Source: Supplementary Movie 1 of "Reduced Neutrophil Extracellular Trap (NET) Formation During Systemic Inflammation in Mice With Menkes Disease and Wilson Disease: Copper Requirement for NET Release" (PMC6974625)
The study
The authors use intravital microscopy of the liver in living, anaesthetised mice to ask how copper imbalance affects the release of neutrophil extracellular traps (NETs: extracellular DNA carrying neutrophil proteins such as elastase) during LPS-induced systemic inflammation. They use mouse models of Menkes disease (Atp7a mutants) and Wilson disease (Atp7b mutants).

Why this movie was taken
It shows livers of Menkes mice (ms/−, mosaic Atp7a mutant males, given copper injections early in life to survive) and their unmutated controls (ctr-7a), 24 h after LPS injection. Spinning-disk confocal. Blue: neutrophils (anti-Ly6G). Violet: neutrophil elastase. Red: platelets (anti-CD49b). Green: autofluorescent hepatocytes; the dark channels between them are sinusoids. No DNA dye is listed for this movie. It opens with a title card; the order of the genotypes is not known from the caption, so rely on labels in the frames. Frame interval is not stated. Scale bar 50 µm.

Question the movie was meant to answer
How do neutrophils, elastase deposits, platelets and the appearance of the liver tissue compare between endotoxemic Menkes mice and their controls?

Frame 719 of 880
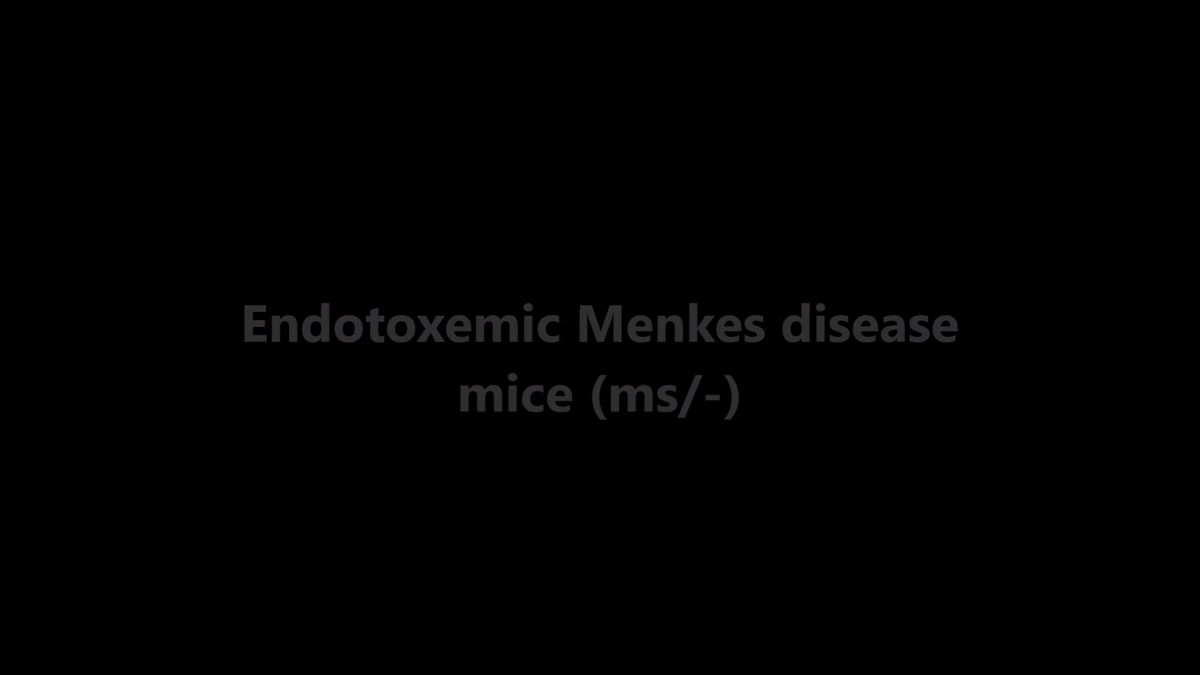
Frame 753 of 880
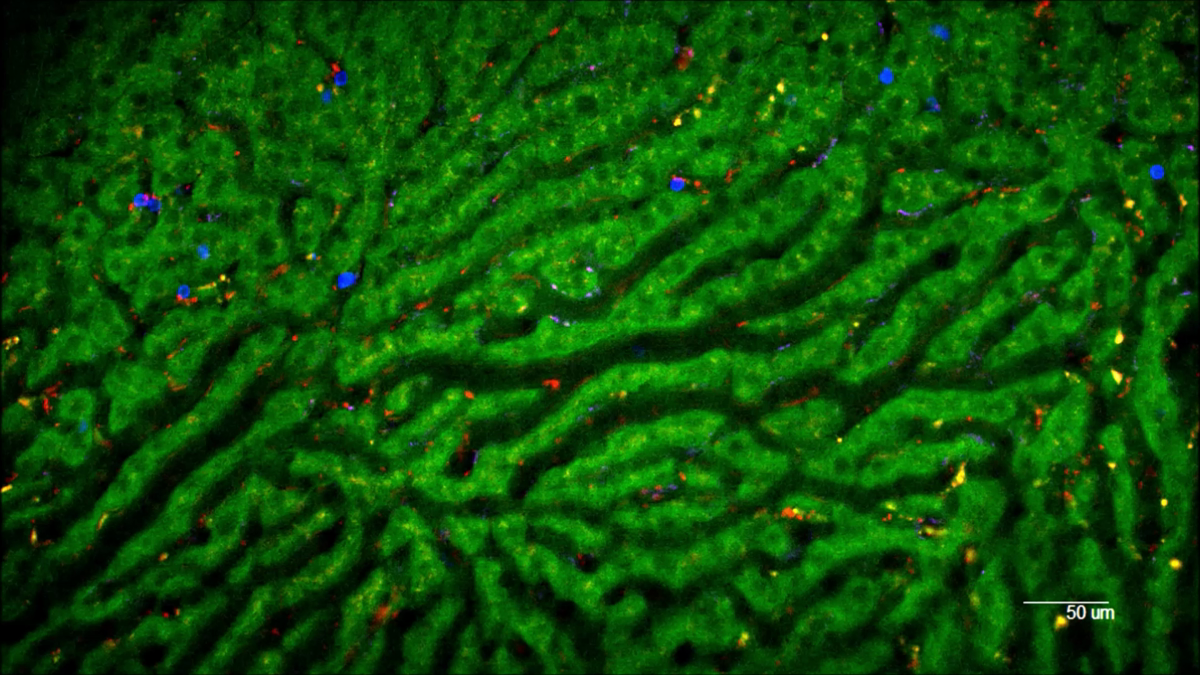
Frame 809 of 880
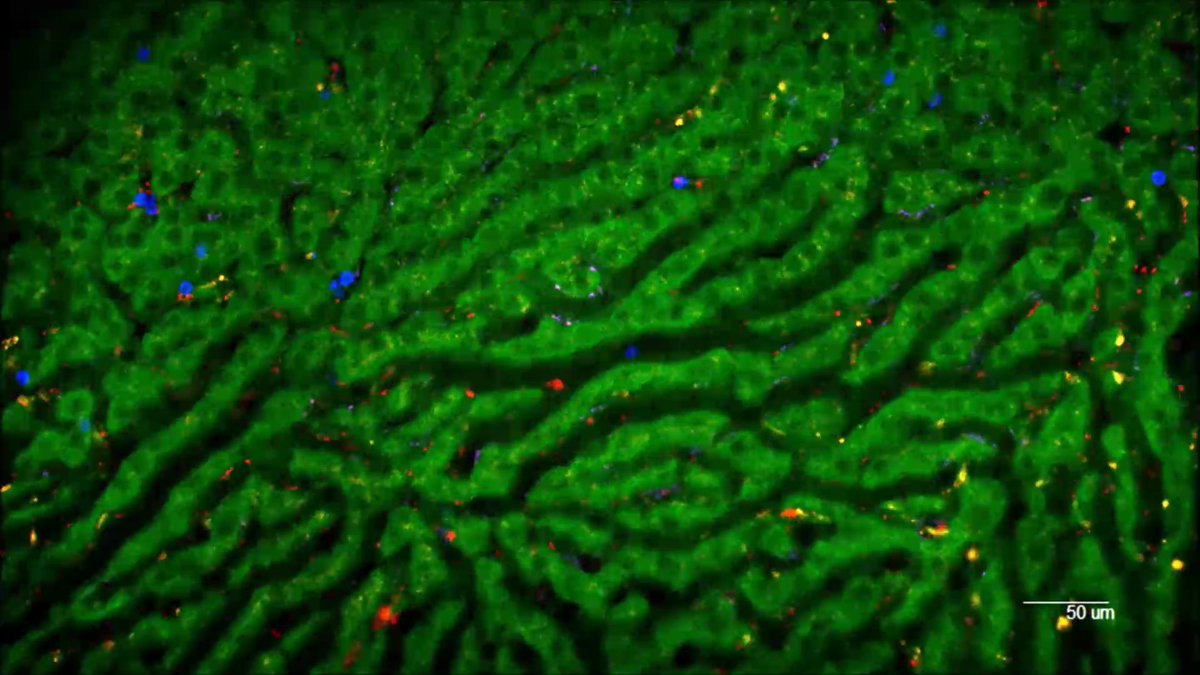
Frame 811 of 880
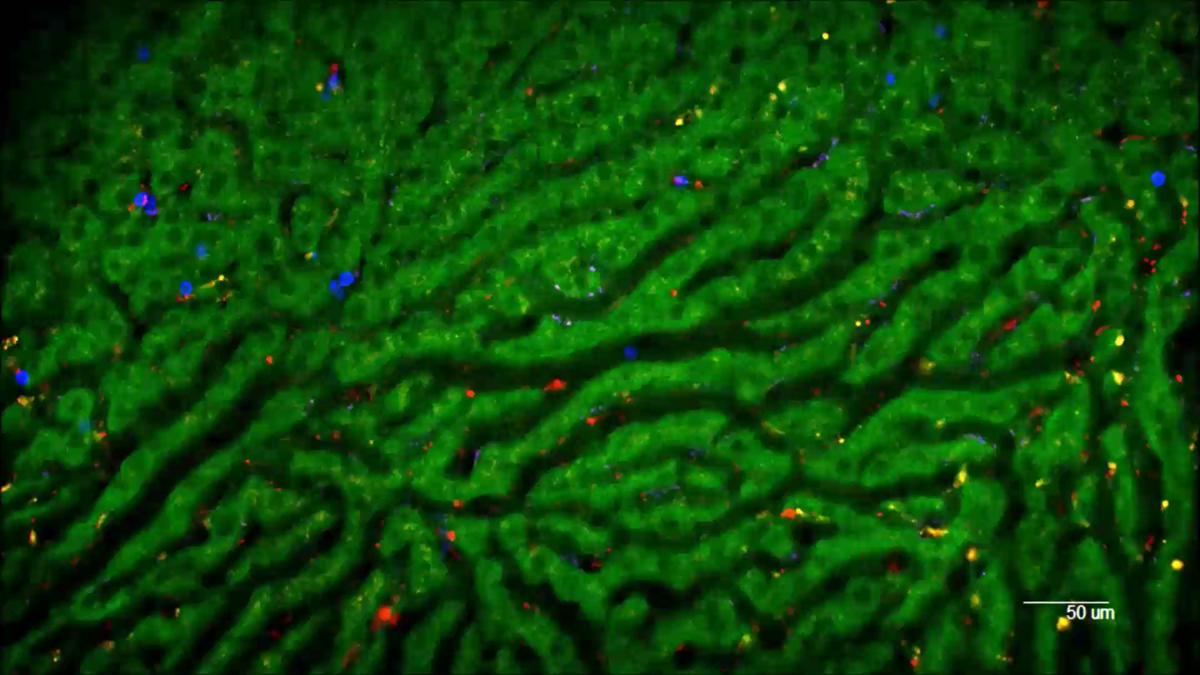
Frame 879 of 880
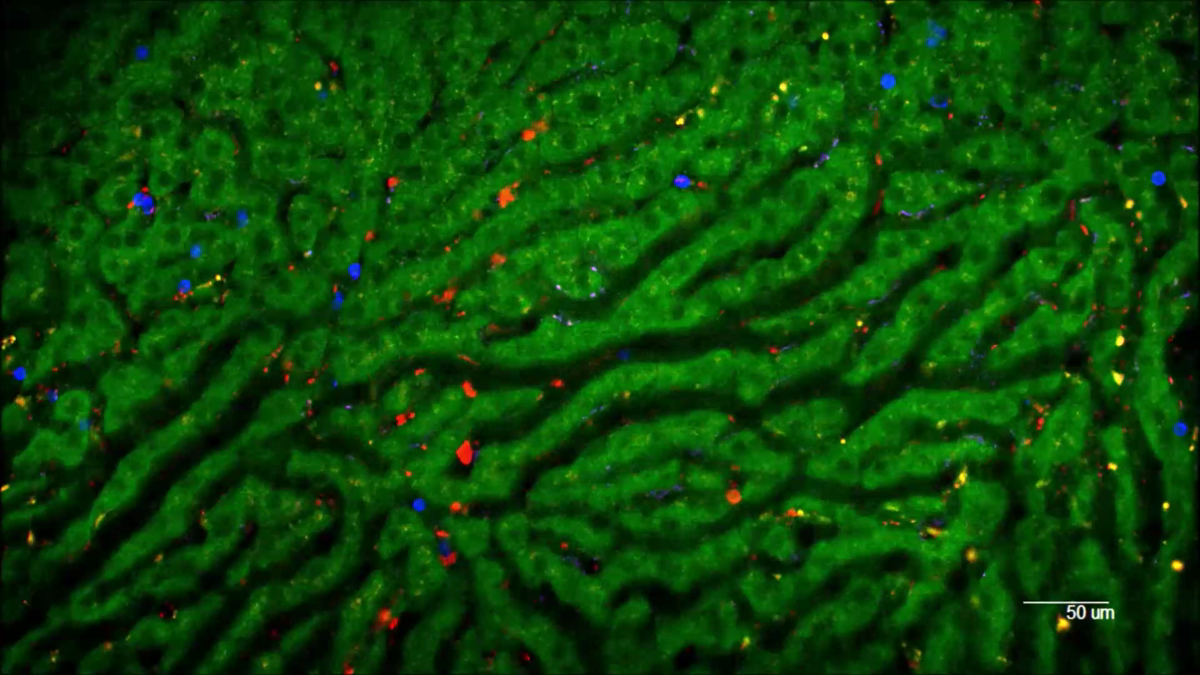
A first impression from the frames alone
Late platelet clumps appear together in one zone that crosses several sinusoids. Seen: CD49b signal is sparse until about 833. A few larger clumps are present at 856. By 879 many more sit in a band running across adjacent sinusoids, while much of the rest of the field gains few. Most have no elastase beside them. Inference: near-simultaneous lodging in separate vessels suggests a shared cause, such as a shower of aggregates from one upstream vessel, a local drop in flow, or a local procoagulant patch of endothelium. Gradual NET-driven capture would be expected to follow the elastase map instead. Local laser injury or a focus shift could also produce a zoned increase. The clip ends while the clumps are present, so their fate is unknown.

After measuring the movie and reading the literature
Platelet clumps form together across neighbouring liver vessels
At the end of one film of one inflamed mouse liver, 15 of 21 newly bright platelet-marker clumps appear in a narrow band crossing several neighbouring small blood vessels, most of them growing in steps; such clumping is already known in these livers, and why it was grouped in place and time was not tested.

What was not tested comes first. The movie has no flow tracer, fibrin, DNA, endothelial or Kupffer-cell label and no stated frame interval, so the cause of the event is inference throughout. It is one event in one animal, in 1 of 4 clips.

The observation itself holds. Platelet-marker area in a band left of centre is steady until about 857, then rises threefold to fourfold by 879, while the rest of the field stays within its earlier range. Of 21 new objects, 15 lie in that strip, which holds 17.5% of sinusoid pixels; random placement did not reach this. Joining objects within 25 µm keeps the result (13 of 19), but joining within 40 or 50 µm removes it. The safest reading is one grouped event, not 15 independent ones. The tissue stays registered and in focus; a slight local tilt is not excluded.

The clumps did not all lodge at once. Onsets spread over 855-877, and 12 of 15 rise in several steps, as accretion would. Three of 15 appear nearly at once and three stand on earlier signal, so some arrival or growth of old deposits is mixed in. A shower of preformed aggregates is therefore less likely but not ruled out.

Elastase does not map the band. Two of 15 clumps lie within 10 µm of it, against 1.3 by chance. The largest clump grows on an existing deposit and two flank a neutrophil, but these are single cases. Figure-level data show Kupffer cells throughout such livers, and platelets may have gathered on them unseen.

A local fall in flow, compression under the coverglass or a procoagulant patch would each fit. Focal laser injury would not, as the microscope is lamp-based.

ctr-7a shows no such event. The Wilson movie fluctuates too much for a strict negative. Nothing here bears on genotype or copper.

The paper plots static platelet cover, lower in endotoxemic Menkes mice, and the passages and figures examined do not describe the event. Growing and sloughing aggregates in LPS-treated liver with the same antibody are already published in PMC3176312, and uneven flow with aggregates in PMC4221155. What remains is a single example of grouping across adjacent sinusoids, worth a longer recording with a plasma tracer and Kupffer-cell and fibrin labels.

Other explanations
1. Shower of preformed aggregates (about 15-20%). For: 3 of 15 zone objects appear nearly in one step; a body near (460,255) shifts and splits at 855-865. Against: 12 of 15 rise in several steps; no onset order along the band (onset-y r=-0.08; onset-x r=-0.50 on 15 points, not interpreted).
2. NET-driven capture of the whole band (about 10%). For: the largest clump abuts violet. Against: 2 of 15 within 10 µm, no more than chance. DNA is unstained and dim elastase may be missed.
3. Aggregates on neutrophils. Two clumps flank a visible neutrophil. The automated neutrophil mask gave 0 of 15 within 10 µm but missed that dim cell, so this negative does not count.
4. Platelets on Kupffer cells (about 20%, compatible with the best explanation). Kupffer cells are unlabelled here. PMC10897202 found such clusters mostly on Kupffer cells or neutrophils.
5. Focus, tilt or display change (about 8%). Against: checks. A small local tilt is not excluded; some upper clumps look orange over hepatocyte signal.
6. CD49b-positive NK cells (under 5% for the band; possible for single round bodies such as (733,494)). They are rare and fainter with this antibody (PMC3176312).
7. Light injury (about 5%). The instrument is laser-free, so focal laser injury is excluded; lamp photo-injury is untested.

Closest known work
Nearest: PMC3176312 (opened): same PE anti-CD49b HMα2, spinning disk, LPS mouse liver. Aggregates as large as neutrophils form, continually expand, slough off and appear to reduce flow; mainly on neutrophils, at 4 h. This already covers growing aggregates. Left as new: one example of grouping across adjacent sinusoids in a short time, not described in the passages read.
PMC4221155 (opened): LPS sepsis; sinusoidal platelet aggregation, microvessel occlusion and uneven flow, linked to NETs.
PMC10897202 (opened): CD49 aggregates in endotoxemic liver, mostly on Kupffer cells or neutrophils.
PMC1550823 (opened): rat CLP; platelet adherence, then lower sinusoidal perfusion.
PMC7918512 (not opened; abstract only).
The searches in checks (titles and abstracts) gave no hit for the zonal pattern.

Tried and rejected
Focus, drift and whole-frame step as full explanations. One simultaneous arrival (onsets 855-877). Elastase seeding of a minority, suggested by 4 of 21: not above chance inside the zone (2 of 15). Clustering after merging at 40 or 50 µm: lost. Local red gain as a way to tell clips apart: 748 px in Menkes, 589 in ctr-7a, 654 in ctr-tx, so it does not. Edge-inflated window sums in a check not used. Automated neutrophil distance: failed on a visible cell.

